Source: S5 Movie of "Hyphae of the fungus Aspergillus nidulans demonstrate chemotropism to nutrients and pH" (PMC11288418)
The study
The authors built a Y-shaped microfluidic device in which two media flow side by side without mixing, and film how hyphae of the fungus Aspergillus nidulans grow when the two layers differ in carbon source, nitrogen source or pH.

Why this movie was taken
It belongs to the pH tests. The upper layer is medium at pH 6.5, the lower layer medium at pH 8 (labelled). Spores are trapped at the left, at 5-µm-wide channels; hyphae emerge into the main channel, 100 µm wide, which leads right towards the outlet. The caption names no strain and no mutant; probably a wild-type control. Transmitted-light images, no fluorescence shown; neighbouring fields are tiled, hence the steps in brightness. One image every hour for 16 h, clock at left. The sequence appears twice, first without and then with tracking: each coloured line is the path of one hyphal tip, and the black horizontal line is the border between layers. Scale bar 100 µm.

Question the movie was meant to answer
Does the pH of the two layers affect where hyphae grow and the direction their tips take, particularly near the border?

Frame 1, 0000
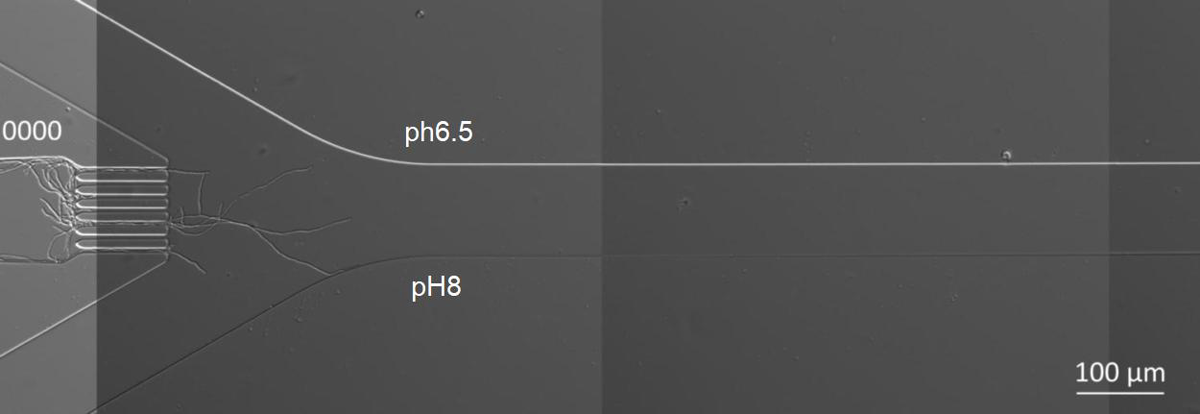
Each Aspergillus nidulans hypha is a walled tube that extends only at its apex. Microtubules and actin carry secretory vesicles to the tip, where they deliver membrane and wall-building enzymes, and turgor stretches the new wall while older wall behind it stiffens. Branches set up new tips, so a colony explores by both extension and branching. Outside pH could act on wall enzymes and on the proton gradient that powers nutrient uptake. The fungus can also adapt: in other work, alkaline pH signals through the Pal proteins to activate the transcription factor PacC. The experiment asks whether tips favour, avoid or turn at the border between pH 6.5 and pH 8.

The spores have already germinated, leaving a tangle of hyphae behind the narrow channels. Several hyphae have passed through and branched in the open junction, the farthest reaching about 200 µm beyond the exits. One tip points into the pH 6.5 side, one runs near the middle, and another has reached the wall on the pH 8 side. So hyphae have entered both sides, and neither pH has blocked growth outright. The border is not drawn here, and a single frame gives neither speed nor turning, so any preference is still open.

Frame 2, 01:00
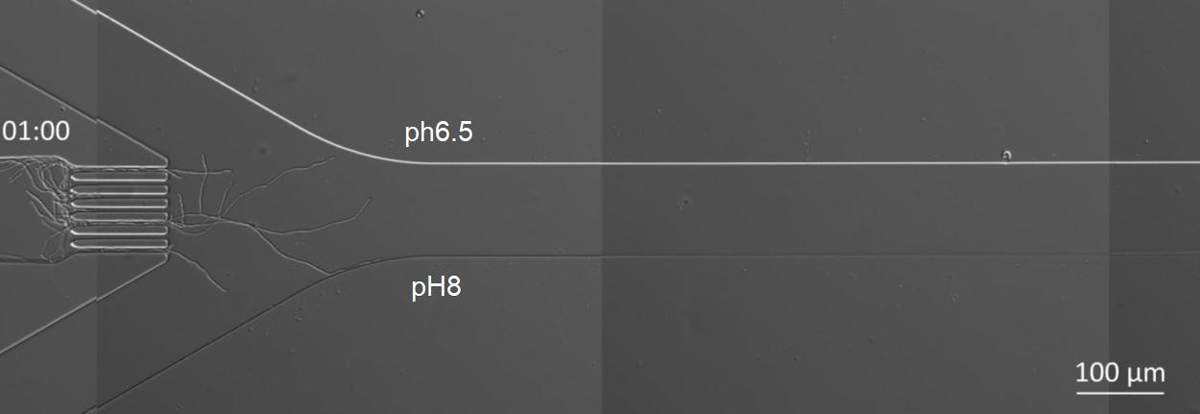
The hyphae keep extending at their apices on both sides. The leading tip toward the pH 6.5 wall and the one near the lowest exit, on the pH 8 side, each gain roughly 30 µm in the hour. The tip already on the pH 8 wall slides along it by about 25 µm, so neither pH 8 nor contact with the wall has obviously slowed polarised growth.

The middle hypha bends sharply toward the pH 6.5 side, probably because its vesicle delivery site shifted within the apex. If the border lies near mid-channel, this tip has probably just crossed it. One bend cannot separate a pH response from ordinary wandering.

Near the exits, side branches lengthen mostly toward pH 6.5. One that had met the uppermost hypha now continues beyond it, so contact did not stop it. A short new hypha or branch also appears at the top exit. This lean is suggestive, but the branches are few.

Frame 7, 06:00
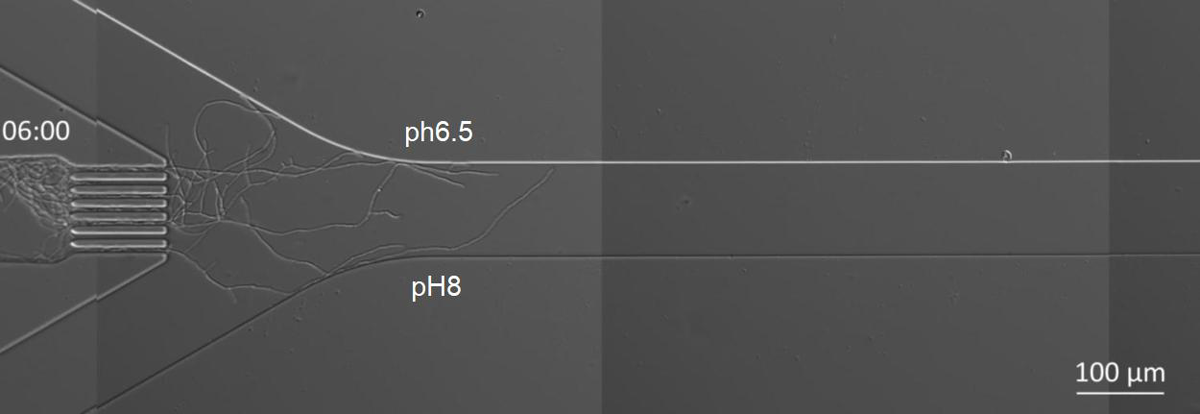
The hyphae are now steering strongly as they extend, and the clearest net shift is toward pH 6.5. The tip on the pH 8 wall grows free of it by 02:00 and then climbs across the channel, passing mid-channel near 05:00 and nearing the opposite wall by 06:00. It covers about 50–60 µm per hour in the last two hours, so the pH 8 side supports fast polarised growth. The middle hypha reaches the pH 6.5 wall by 03:00 and then runs along it, probably guided by contact at the apex.

Other tips argue against a simple rule. One branch arcs over by 50–60° entirely on the pH 6.5 side before it touches the wall at 04:00, so turning needs no border; it then bows backward as it pushes on the wall, and a second hypha growing up beside it completes an apparent loop. The lowest hypha reaches the pH 8 wall and follows it, while one tip along the pH 6.5 wall veers back toward mid-channel.

New branches thicken the network near the exits, mostly toward pH 6.5; only a short one points into pH 8. The bias is growing, but starting position and walls could contribute.

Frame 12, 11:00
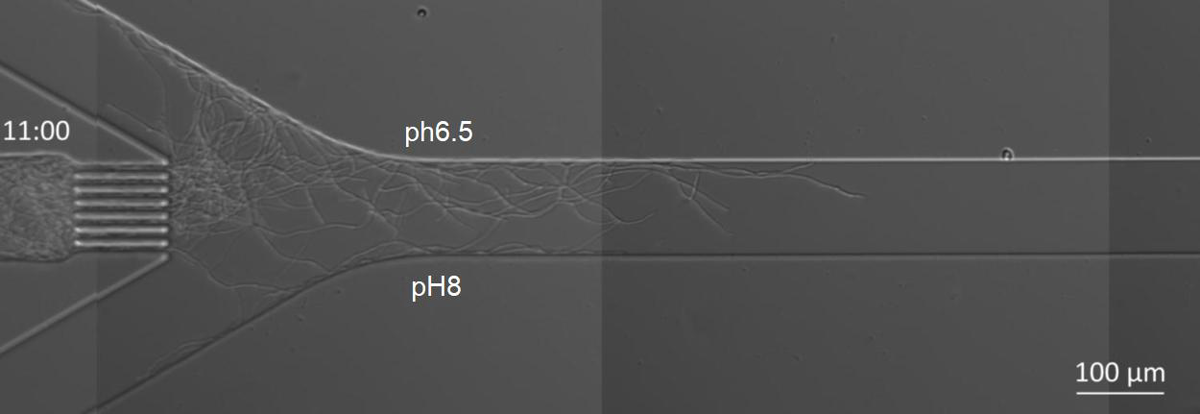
The colony is now branching heavily, and most of its new biomass lies on the pH 6.5 side. Subapical branches set up many new tips, so near the exits the mesh thickens and spreads into the pH 6.5 inlet. Some tips there extend toward the inlet, against the expected flow, so flow alone does not explain the bias.

The crossing tip meets the pH 6.5 wall around 07:00. A tip, probably the same one, then leads along that wall at roughly 65–80 µm per hour, before veering inward by 11:00 while still short of mid-channel. One of its branches heads toward pH 8, gaining about 50 µm from 09:00 to 10:00, then only about 10 µm after passing mid-channel. That fits slowing in alkaline medium, but it is one tip in a softly focused frame.

On the pH 8 side, a few hyphae still lengthen along the wall, including into the inlet, while the open medium stays sparse. So pH 8 permits growth, but probably supports less branching; denser parent hyphae at pH 6.5 would also amplify the difference.

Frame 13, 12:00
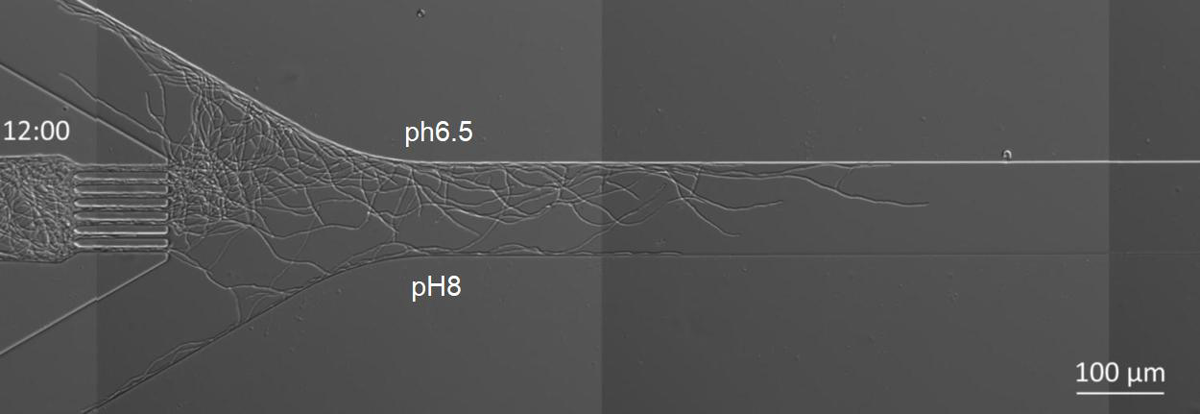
The hyphal tips near mid-channel are now changing course, the closest thing yet to a border response. The leader, heading from the pH 6.5 wall toward pH 8, still gains about 75 µm but levels out near mid-channel and runs along it. A branch behind it bends back slightly toward pH 6.5, gaining about 60 µm. A hypha that had lifted off the pH 8 wall climbs past mid-channel, gaining about 70 µm. An uneven pH across the apex may shift vesicle delivery, but flow or ordinary wandering could also align tips, and the border is still undrawn.

One neighbour, already on the pH 8 side, adds only 10–15 µm, a second slow hour now seen in a sharp frame. Alkaline medium could slow its wall extension or nutrient uptake, yet another hypha gains about 60 µm along the pH 8 wall in the same hour, so the slowing is not general.

In the pH 6.5 inlet, one tip extends about 60 µm upstream and another branch lengthens near the exits. The mesh there looks much denser, though sharper focus exaggerates this. pH 8 hyphae remain mostly along the wall.

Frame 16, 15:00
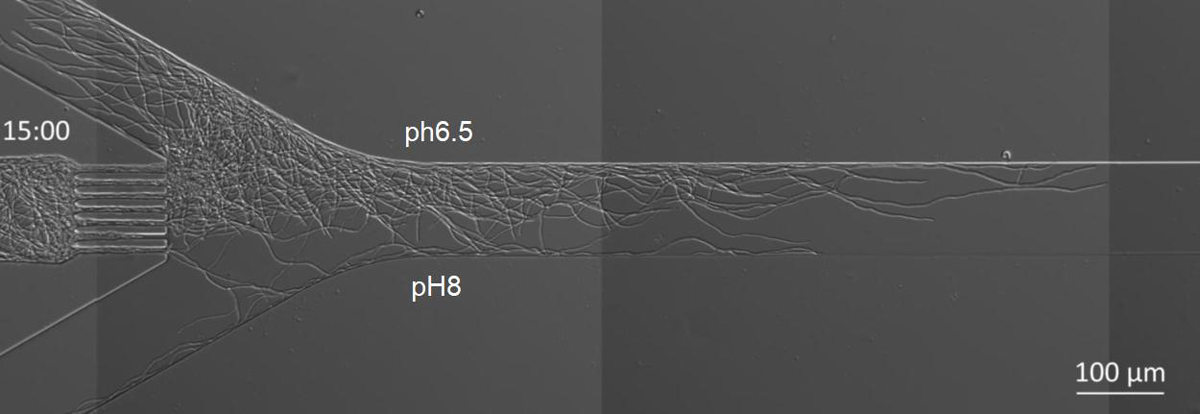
The colony is now putting most of its growth on the pH 6.5 side. Abundant subapical branching turns the junction into a dense mat, and by 14:00 many new tips fan upstream, nearly filling the visible pH 6.5 inlet by 15:00. The pH 8 inlet keeps a few wall hyphae and one thin, slowly lengthening branch.

The leader, which had levelled out just short of mid-channel, swings away from it at about 70 µm per hour, which fits border steering through shifted vesicle delivery at the apex. A second tip does the opposite: it passes mid-channel and flattens about 10 µm inside the pH 8 half, without turning back. Nor is the middle a barrier near the junction, where branches cross and several reach the pH 8 wall; the hypha-covered share of the pH 8 half there roughly doubles from 12:00 to 15:00, though it stays well below that of the pH 6.5 half.

Speed in pH 8 is mixed. The lagging tip quickens from about 20 to 30 µm per hour, while a pH 8 wall hypha manages 50–60. Network density therefore differs more clearly between the sides than extension, although the denser pH 6.5 network itself produces more tips.

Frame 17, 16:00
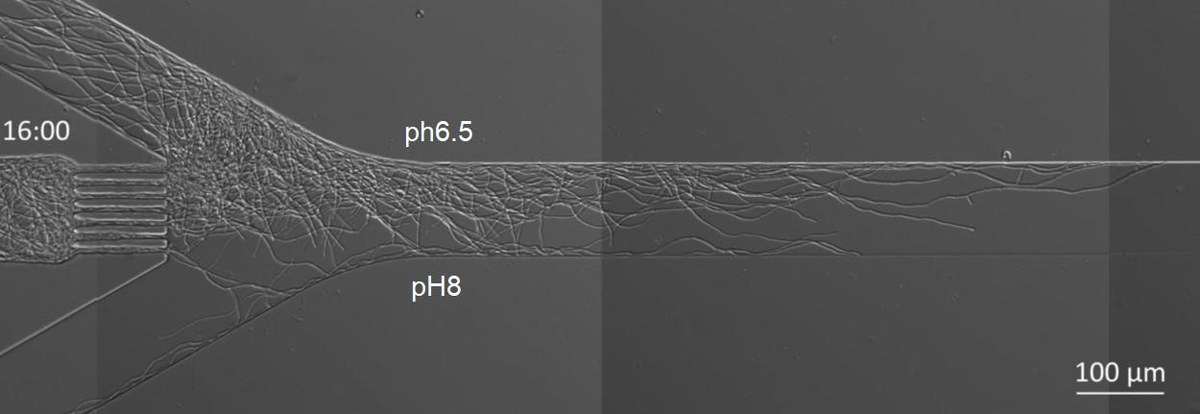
The colony ends this first run strongly biased toward pH 6.5, although the border does not act as a barrier. The leader reaches the pH 6.5 wall, again gaining about 70 µm, so steering has not cost it speed. More hyphae crowd the pH 6.5 inlet, while the pH 8 inlet remains nearly empty apart from wall hyphae and the thin branch, which gains about 20 µm.

The tips inside pH 8 disagree. The second tip drifts deeper, gaining about 45–50 µm. The former laggard, farther inside, turns about 25° back toward mid-channel and gains about 35 µm; it crosses a wall hypha that has bowed into its path, so contact could have turned it as well as pH. The pH 8 wall hypha also advances about 50 µm. At the mat's lower edge, some tips facing pH 8 gain about 25–30 µm, while neighbours barely move.

Alkaline medium therefore permits polarised growth, but probably biases direction and branching in only some tips. Crowding or nutrient depletion could also stall tips at the edge, and the border remains undrawn.

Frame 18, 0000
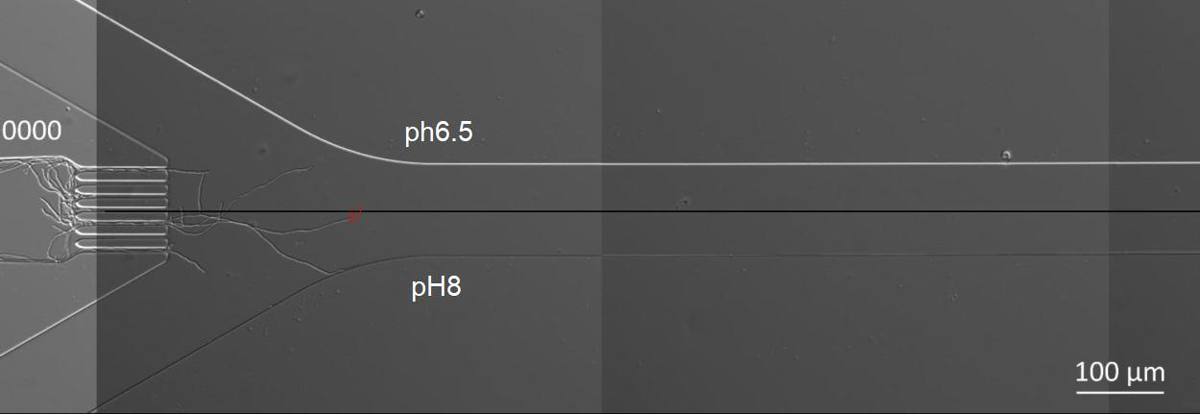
The recording restarts, so the sparse network is the same colony at time zero, not dieback of the mat. What is new is the border, drawn at mid-channel. It marks the expected pH transition rather than a measured one; in the same device with a dye in one layer, the edge also lay near mid-channel, but was about 10–20 µm wide and shifted by about 10 µm as hyphae filled the channel. The middle hypha's apex, the one now tracked, starts within about 5–10 µm of the line, so its turn toward pH 6.5 in the first hour was made within the likely transition.

The line also shows that the middle hypha leaves its narrow channel just on the pH 8 side, and several of its branches already cross into pH 6.5. This weakens my earlier suggestion that starting position explains the bias: much of the early branching network is rooted at or below the border. An apex this close could meet different pH on its two flanks, probably enough to shift vesicle delivery, though dips of a few micrometres across the line cannot be read as entering a new pH.

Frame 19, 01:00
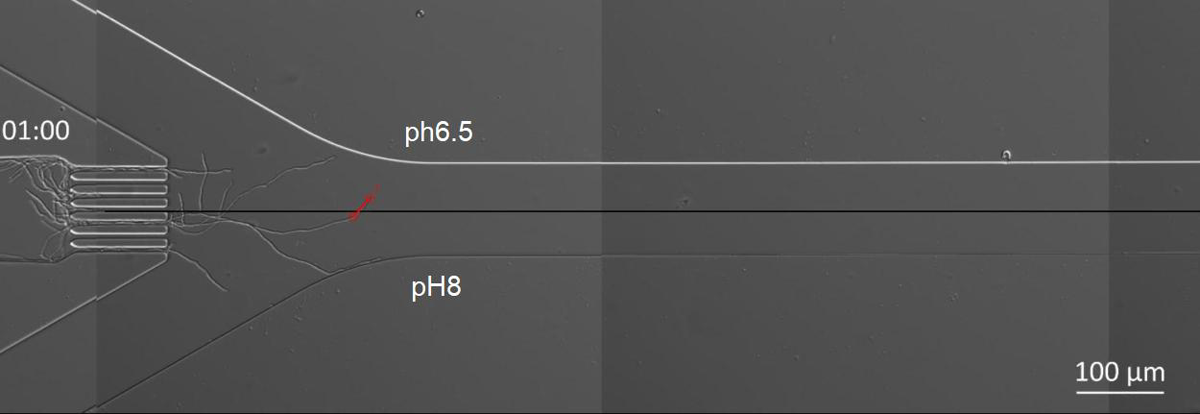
The middle hypha crosses from pH 8 into pH 6.5 and keeps extending. Its tracked apex starts just on the pH 8 side, gains about 35 µm in the hour and ends roughly 15 µm beyond the border, which confirms the crossing inferred in the first run. It was already climbing towards the border at a shallow angle, so what changed was a steepening of about 35–40°, made about 7 µm before the line. The vesicle supply centre probably shifted towards the apex's pH 6.5 flank; in another fungus, Fusarium oxysporum, germ tubes between opposing acid and alkali gradients also turn toward acid (PMC10128062). The turn cost no visible speed: neighbouring tips on either side gain about 30 µm.

Near the exits, three side branches whose parent hyphae run at or just below the border lengthen by about 15–25 µm, almost straight into pH 6.5. No comparable branch heads into pH 8 in this hour. Branches often emerge at steep angles, so their side is more telling than their angle. With so few branches and a single tracked tip, chance remains possible.

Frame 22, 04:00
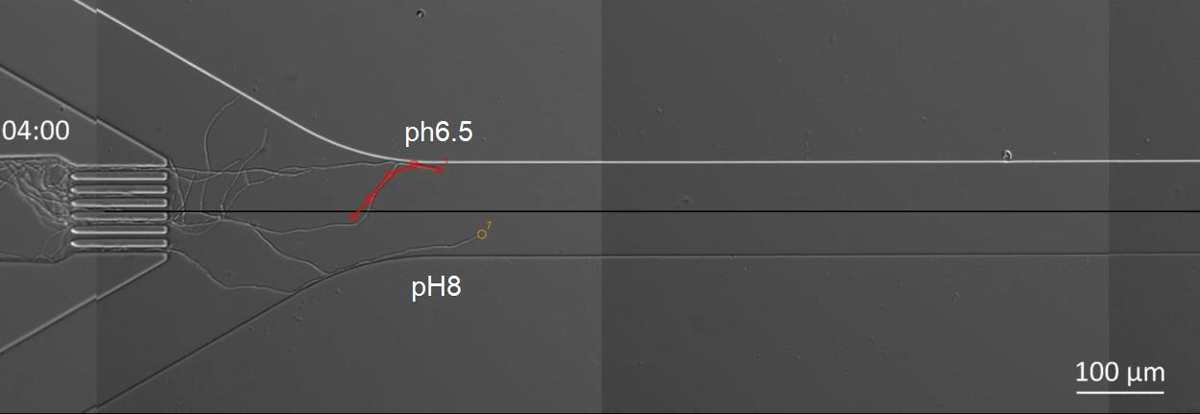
The middle hypha finishes crossing the pH 6.5 half, and its steering passes to the wall. Its tracked apex reaches the wall between 02:00 and 03:00, then follows it and dips slightly away, at about 36, 28 and 31 µm per hour. Contact probably redirects apical vesicle delivery here, so this later path says little about pH. Its older bend now lies about 15 µm inside pH 8, off the recorded track, so the hypha itself was displaced, probably by turgor pushing the tip against the wall, or by flow.

The pH 8 wall hypha accelerates from about 35 to 49 µm per hour. It comes free of the wall by 02:00, mostly by growing straight as the wall curves away. Its real turn comes after 03:00, some 40 µm below the border, so wandering fits as well as pH sensing.

Branches keep lengthening into the pH 6.5 inlet, while the lowest hypha extends about 40 µm per hour to the pH 8 wall: direction differs, not speed.

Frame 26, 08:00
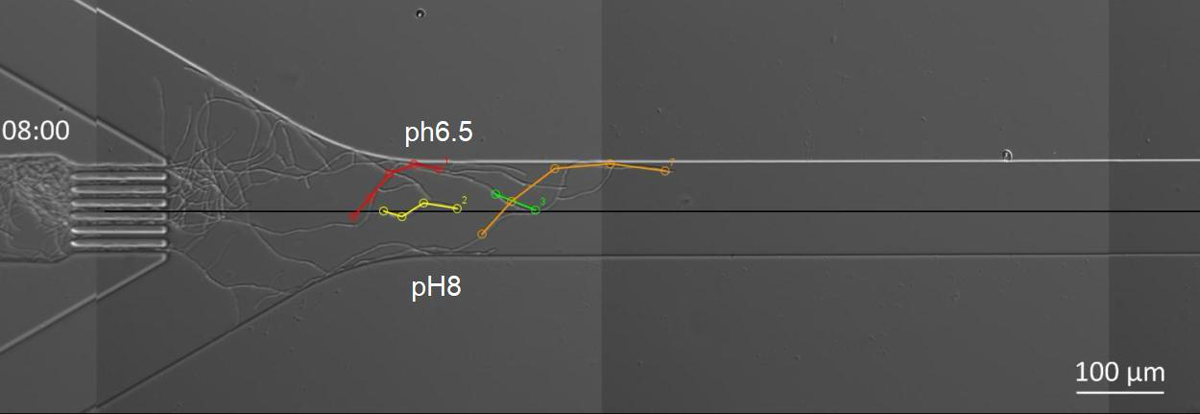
The colony's tips now respond to the border in different ways. The former pH 8 wall hypha crosses into pH 6.5 between 04:00 and 05:00, climbing more steeply, and accelerates from about 50 to 62–65 µm per hour. It reaches the wall near 07:00, then veers slightly away. Its older trunk later lies downstream of its recorded path, bowed along the border, so flow or axial push displaced it, and its present shape does not record how it steered.

A branch that emerges from the middle hypha at the border gives better evidence. Its tracked tip dips about 7 µm below the line, turns back by 07:00, then levels out just inside pH 6.5, quickening from roughly 22 to 39 µm per hour. Apical vesicle delivery probably shifted without growth arrest, although small oscillations are also normal wandering. Another branch, descending from pH 6.5, gains about 48 µm and has only just reached the border, exactly where the bowed trunk lies, so what it does next may owe as much to contact as to pH.

Branching thickens the pH 6.5 inlet, while pH 8 hyphae still extend along their wall.

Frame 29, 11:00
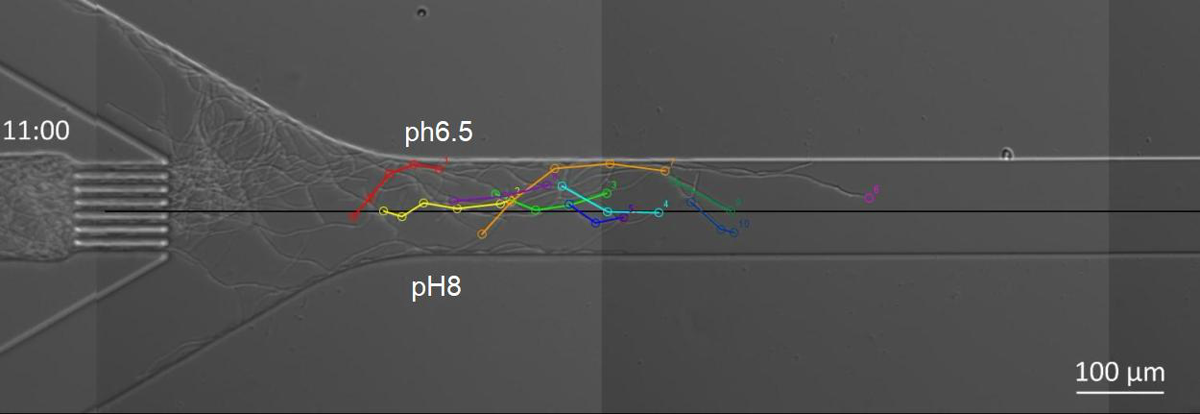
The hyphae turn near the border, but mostly where they meet other hyphae, so pH and contact are hard to separate. The branch that reached the border at 08:00 does so against the trunk lying there and next appears running up along it. By 10:00 two tips diverge close to where it leaves the trunk: one rises about 15° into pH 6.5, the other dips roughly 13 µm into pH 8, curving back toward the border without recrossing by 11:00. Another tip falls from pH 6.5, meets the border at 10:00, dips a similar distance beyond it and swings back to the line by 11:00, gaining about 60 µm.

A hypha from the pH 8 wall has also left it, climbing about 60 µm since 10:00 to within about 12 µm of the border. It meets the two dipping hyphae there, so contact may guide all three, though a pH cue shifting apical vesicle delivery would bend them the same way.

The tip farthest into pH 8 flattens but slows from about 45 to 16 µm per hour, while pH 8 wall hyphae gain about 45, so alkalinity alone does not explain its slowing. Untracked branches still cross near the dense network, and tracks begun near the border do not sample the whole colony.

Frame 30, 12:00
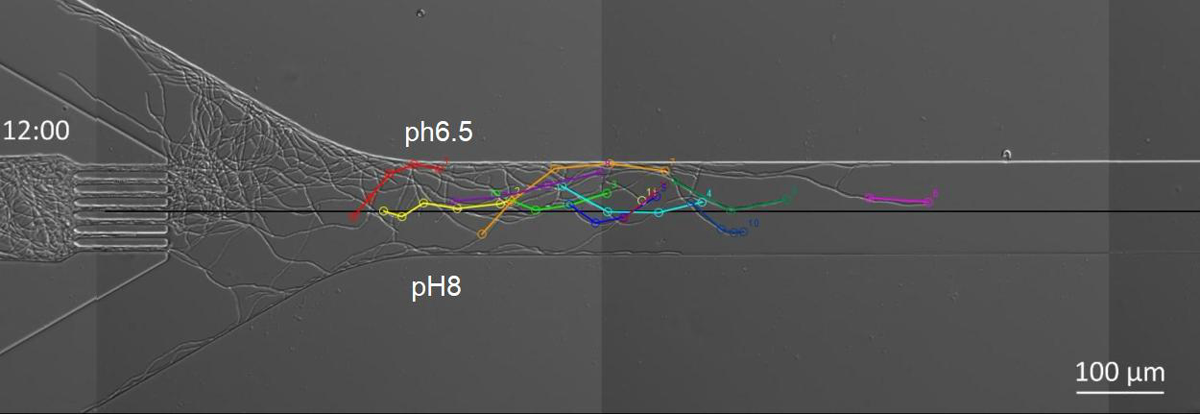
The hyphae bend toward pH 6.5 while still extending, the strongest hour so far for steering at the border. The branch that had just come down to it swings about 40° upward and gains roughly 65 µm. The tip that had dipped below and returned to the line lifts about 11 µm into pH 6.5 while gaining 50 µm. The hypha that had left the pH 8 wall holds its course, crosses the border and gains about 70 µm; the neighbouring tip that had dipped into pH 8 is drawn along the same route, but beyond their meeting point its own path cannot be told apart. Two turns and a straight crossing without arrest fit a vesicle supply centre that shifts within some apices, and flow alone would not lift them across the channel, but hyphae also touch here.

The leader levels out about 10 µm short of the line, at about 70 µm per hour, perhaps sensing a diffusion-blurred pH transition or just being aligned by flow.

The deepest pH 8 tip runs parallel to the border and gains only about 12 µm, while a pH 8 wall hypha still lengthens by roughly 60 µm, so its stall looks individual. A newly tracked branch is heading for the border, its response still open.

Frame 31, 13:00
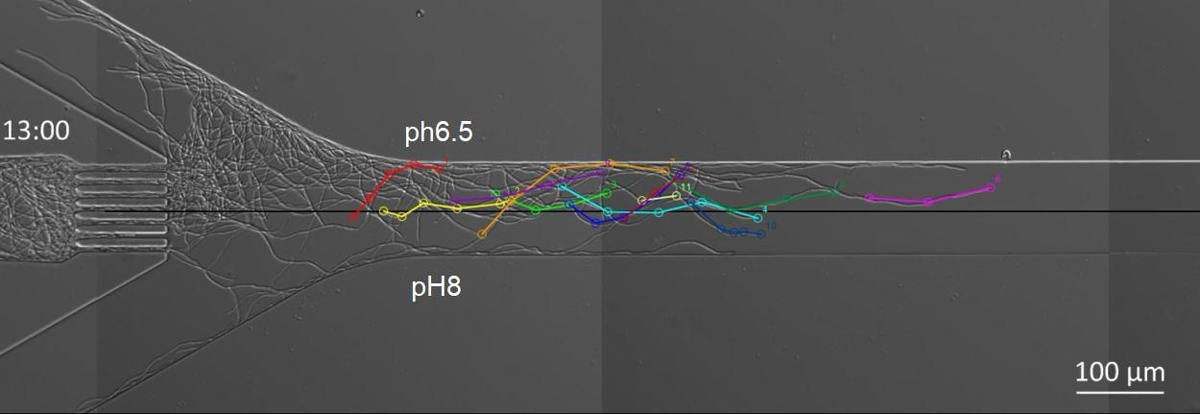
The hyphae keep redirecting growth at full speed, mostly toward pH 6.5, but one tip now contradicts the pattern. The leader, level last hour, turns about 15° away from the border and gains roughly 70 µm. The newly tracked branch swings out of a steep descent about 10–12 µm short of the line and gains 40 µm, while the track continuing the hypha that crossed from pH 8 climbs almost to the pH 6.5 wall. The branch that swung upward last hour gains about 60 µm and runs into the leader's older trunk. Turning before the line could mean that tips sense a diffusion-blurred pH transition, although neighbouring hyphae might also deflect them.

By contrast, the tip that had lifted into pH 6.5 turns down and enters pH 8 by about 8 µm, gaining some 65 µm. Its lift was therefore not a settled choice.

The deepest pH 8 tip gains only about 20–25 µm, while the nearby wall hypha gains roughly 60. Part of that hypha's older trunk has bowed off the wall, probably buckled by axial push as its tip extends under confinement, or lifted by flow.

